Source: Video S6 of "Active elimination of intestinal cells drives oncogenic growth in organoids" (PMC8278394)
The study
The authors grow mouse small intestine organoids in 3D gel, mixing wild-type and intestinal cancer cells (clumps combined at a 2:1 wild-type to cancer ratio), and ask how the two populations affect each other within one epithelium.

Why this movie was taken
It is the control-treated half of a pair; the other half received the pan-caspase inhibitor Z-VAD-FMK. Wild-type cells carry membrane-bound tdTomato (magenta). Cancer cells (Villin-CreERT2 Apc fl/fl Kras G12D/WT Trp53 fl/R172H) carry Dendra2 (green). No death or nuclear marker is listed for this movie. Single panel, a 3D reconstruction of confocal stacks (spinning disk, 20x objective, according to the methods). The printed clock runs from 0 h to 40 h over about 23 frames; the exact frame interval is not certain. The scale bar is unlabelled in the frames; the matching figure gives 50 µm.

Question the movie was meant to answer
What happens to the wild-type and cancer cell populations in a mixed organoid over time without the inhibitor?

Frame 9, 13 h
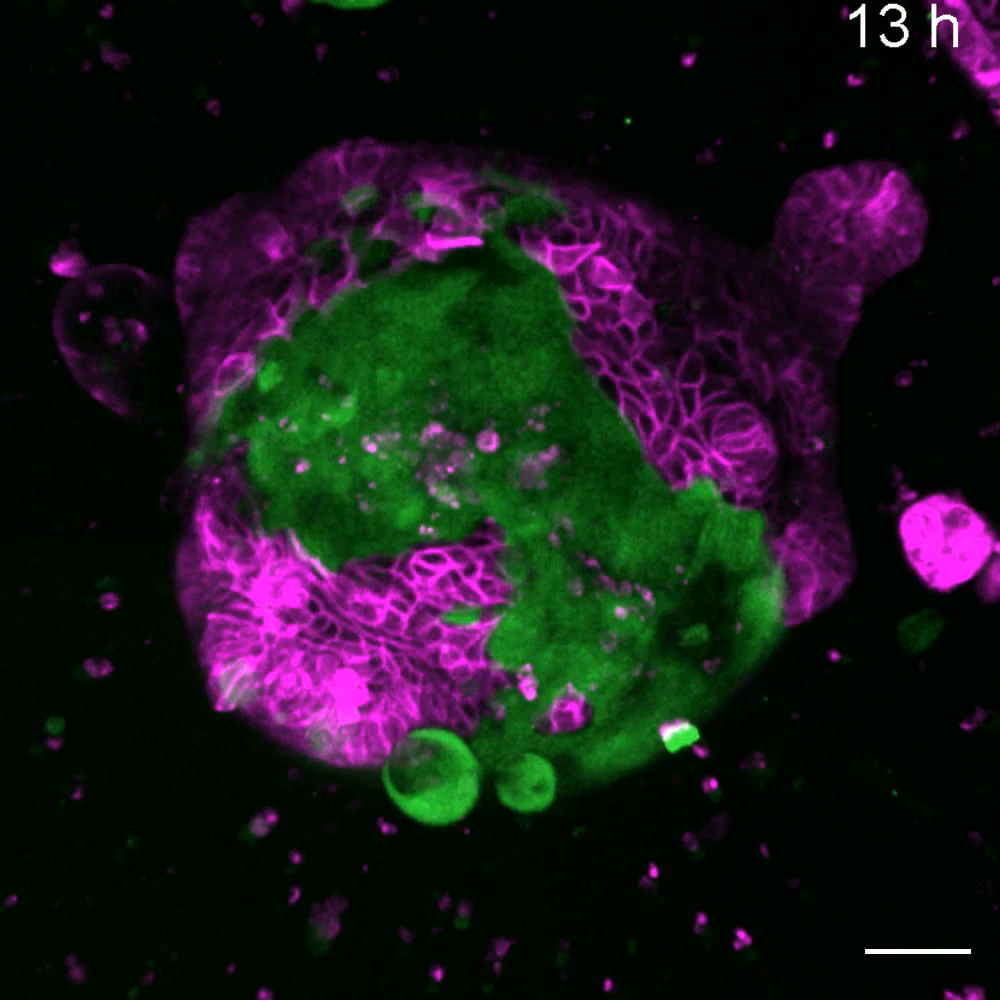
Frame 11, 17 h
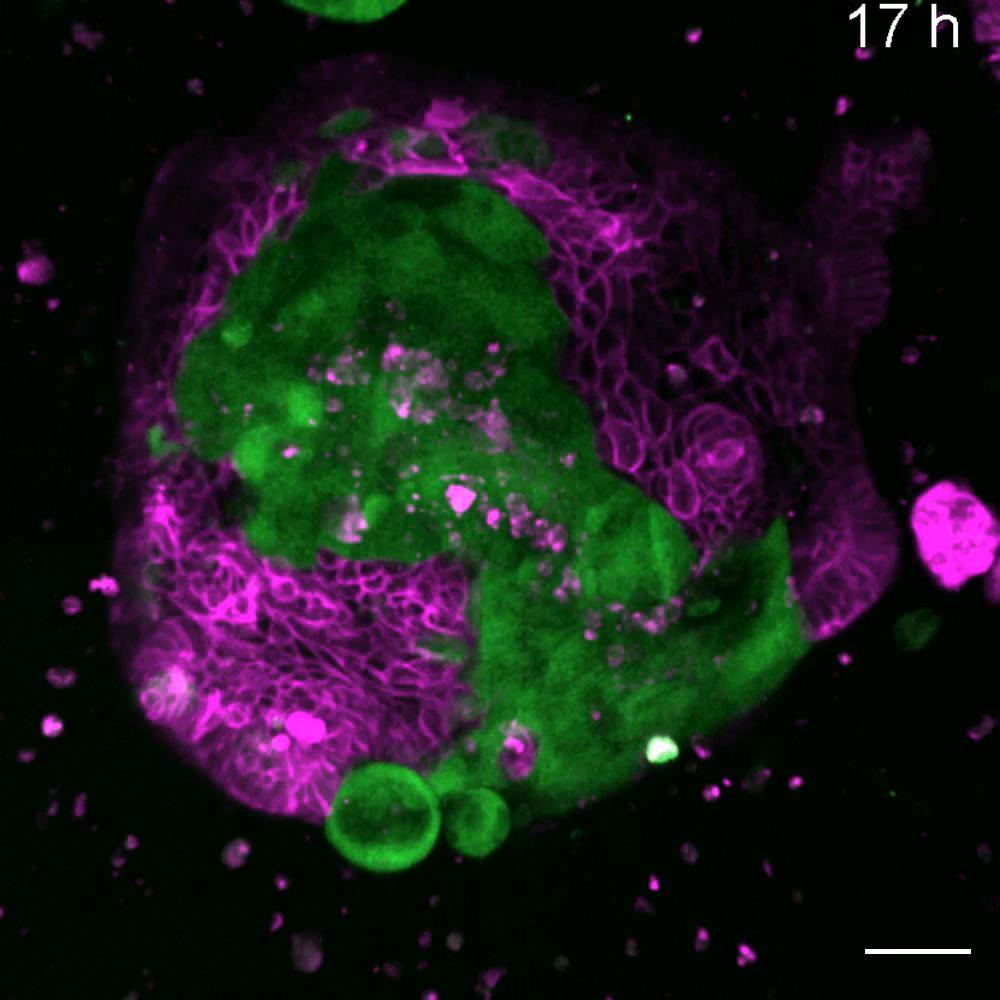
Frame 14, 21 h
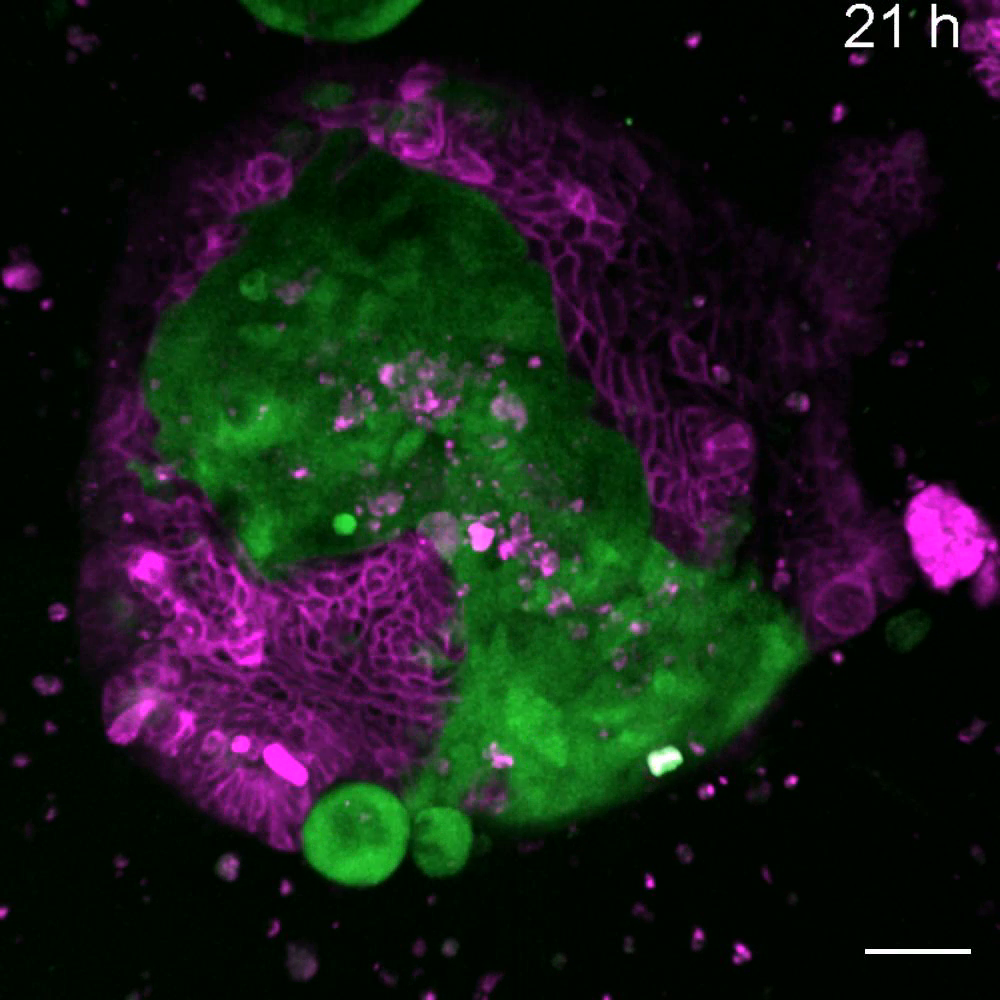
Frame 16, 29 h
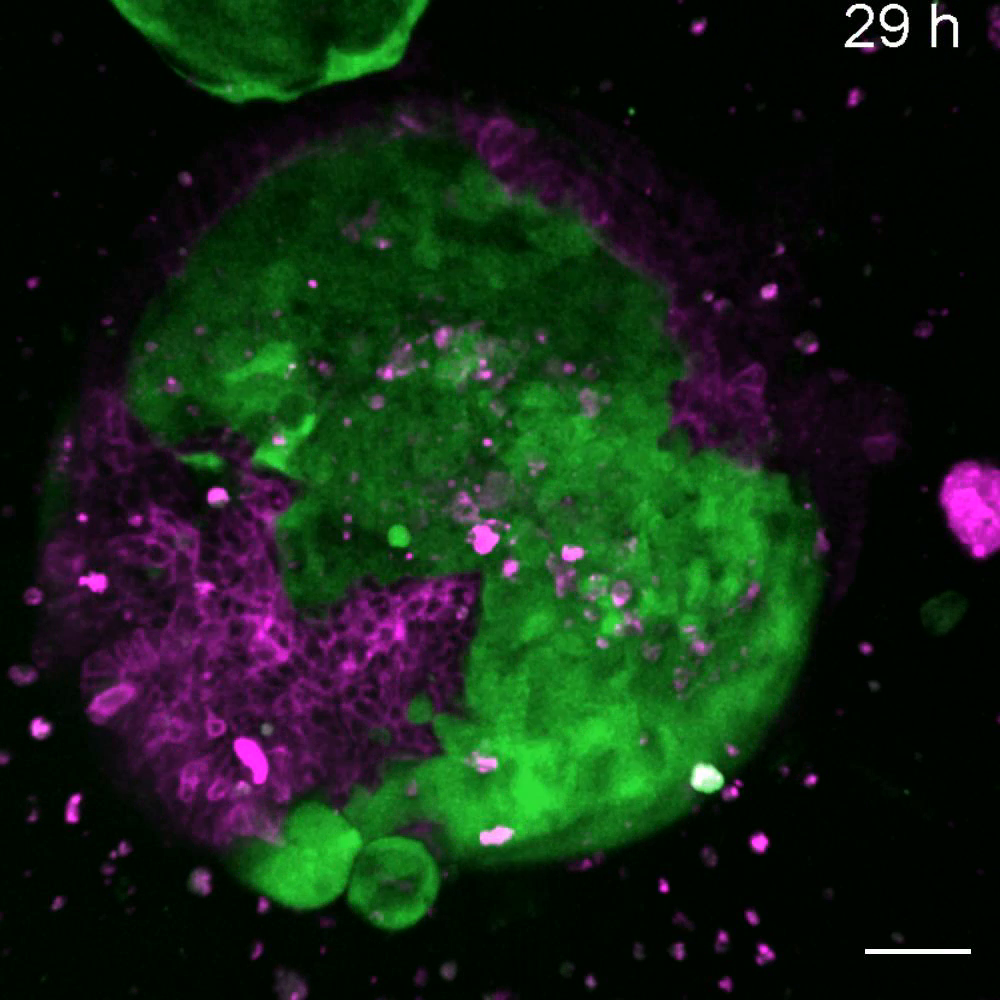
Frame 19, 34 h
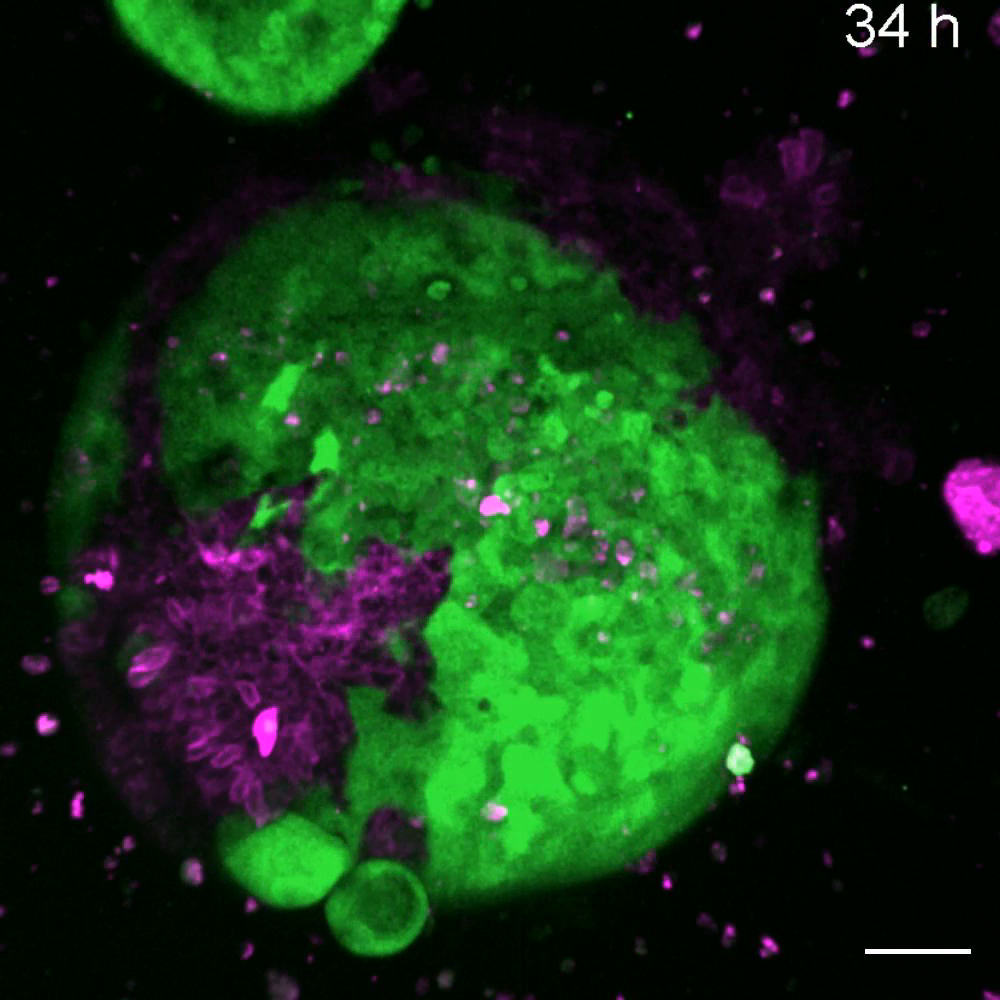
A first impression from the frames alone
An enclosed cancer islet stays small for about a day, then links with the main sheet and helps split the wild-type patch. Frames: a few Dendra2 cells are enclosed in the wild-type flank by about 13 h. A similarly small group is visible there at 18-19, 29-30 and 33-34 h with little growth, then opens toward the sheet at 35 h and forms a second tongue by 37 h. Inference: small cancer groups surrounded by wild-type cells may be held in check, while large fronts win, so competition may depend on group size or border geometry. The islet may also act as a weak point that lets the patch break from inside. Continuity through the 24-29 h gap is probable, not proven.

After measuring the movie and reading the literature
Lone border cancer cell; restraint not shown
A green patch read as a cancer islet trapped for a day is about one cell wide, clearly cut off from the cancer front in only 5 of the 12 frames from 12 to 34 h, and cannot be shown to be the same cell throughout, so this movie does not show that neighbours hold it back.

The deciding tests cannot be run here: there is no z-stack, no nuclear marker and no frame between 24 and 29 h. Whether wild-type neighbours restrain a small cancer islet is therefore untested.

What is seen is smaller than the first reader's claim. A green patch lies inside the wild-type border at 12-14 h and again at 30-34 h. It is not red bleed-through. Its half-maximum area is 94-129 um2 in six of six frames measured, near one cell, 7-10.5 um from the sheet. Before 12 h, cancer cells at this place adjoin or partly join the front. It is clearly separate in 5 of 12 frames between 12 and 34 h, intermediate in one and bridged in six. The bridge might be blur, since the patch is dimmer then and a strict cut-off still separates it in three of the six. The patch jumps 14-23 um relative to a debris landmark between 21 and 29 h, and matching of the wild-type pattern fails there, though that test also failed for one 1 h pair.

The ordinary reading is a ragged, moving border that leaves a cancer cell one cell width ahead and later takes it back. Staying small for about 22 h says little, because mixed cancer cells double roughly every 19 h (from Fig 1C) and a daughter could rejoin unseen.

Some results go the other way. Two patches on the upper flank also stay small until at least 21 h, which withdraws my earlier statement that such groups are absorbed by 12 h; they lie on a curved, dim edge. The islets of the caspase-inhibited movie show no steady growth either, and are about four times larger per cell, so area is a poor cell count. In Video S5, by eye, scattered patches merge within about 15 h.

An islet is not needed to split wild-type tissue: a large tongue from the sheet cuts in before the islet joins, and in the one patch followed in Video S3 a deepening bay leaves a spur with no islet seen. Still, the upper tongue runs through the islet's position, so a local contribution remains possible.

The paper uses this movie only to show wild-type loss; Fig 2G shows the organoid without comment on islets. Neighbours are known to separate daughter cells in intestinal organoids (PMC6023609), and simulations show that geometry matters for losers (PMC8137148). What remains is an unannotated example. Counted nuclei in many islets, in 3D, would decide.

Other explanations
1. Different front cells at 12-14 h and 30-34 h (about 50%, compatible with the best reading). For: 14-23 um jumps and failed matching at 21-29 h. Against: similar size and position.
2. Cell always joined to the sheet above or beneath WT cells (about 25%, overlaps). For: bridge at frames 11-16. Against: dark gaps at frames 8-10 and 17-18. Needs a z-stack; cannot be run.
3. Small cancer groups held in check by WT neighbours (about 10%). For: constant area here; two upper-flank patches small until at least 21 h. Against: only about one division is expected; the upper patches lie on a curved, foreshortened, dim edge, and 11 h is about half a doubling. In S5 scattered patches coalesce within about 15 h by eye. S7 is no clean contrast: the joined islet measures 1006, 846, 669, 1187, 1218 um2 at frames 24, 25, 27, 29, 33, not steady growth. Needs counted nuclei in many islets; cannot be run.
4. Islet as weak point splitting the WT patch (about 10%). For: the second tongue of frames 20-21 passes through its position. Against: a larger tongue from the sheet cuts in at frame 18, before the islet joins; in 1 of 1 WT patches followed in S3, a bay of the main cancer sheet deepens and leaves a spur, with no islet seen in sampled frames 10-56. Needs ablation; cannot be run.

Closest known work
Nearest: PMC6023609 (opened): in mouse intestinal organoids neighbours wedge between daughters (31/50 divisions), an ordinary route to isolated cells; no cancer mixing. Left as new here: only an unannotated example of lone cancer cells at a WT/cancer border. PMC8137148 (opened): simulations in which tissue organisation and LOSER colony size set time to elimination; concerns losers, not small winner groups. PMC7817173 (opened): HrasG12V skin clones, edge and core fates change with clone size; other tissue. PMC8666359 (opened): same lab's protocol; no islets in passages read. PMC6548300 (abstract only): single Ras cells repelled by normal neighbours. No paper found on a size threshold for winner islets in mixed intestinal organoids.

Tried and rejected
I first held that upper-flank cancer groups are all taken into the sheet by about 12 h; closer viewing shows two patches still separate at 21 h, so that argument is withdrawn. Area growth: unreliable, as bridging and brightness alter area. Automatic whole-organoid islet counts found the islet only at frames 9-10 and missed frames 17-19, where the WT membrane is dim, so their late zeros are not used. WT-pattern tracking cannot settle identity. Bleed-through: green/red in bright WT pixels has median 0.19, so the islet's green is not WT bleed. The sheet brightens late (median 51 to 100), which makes late bridges easier to see.

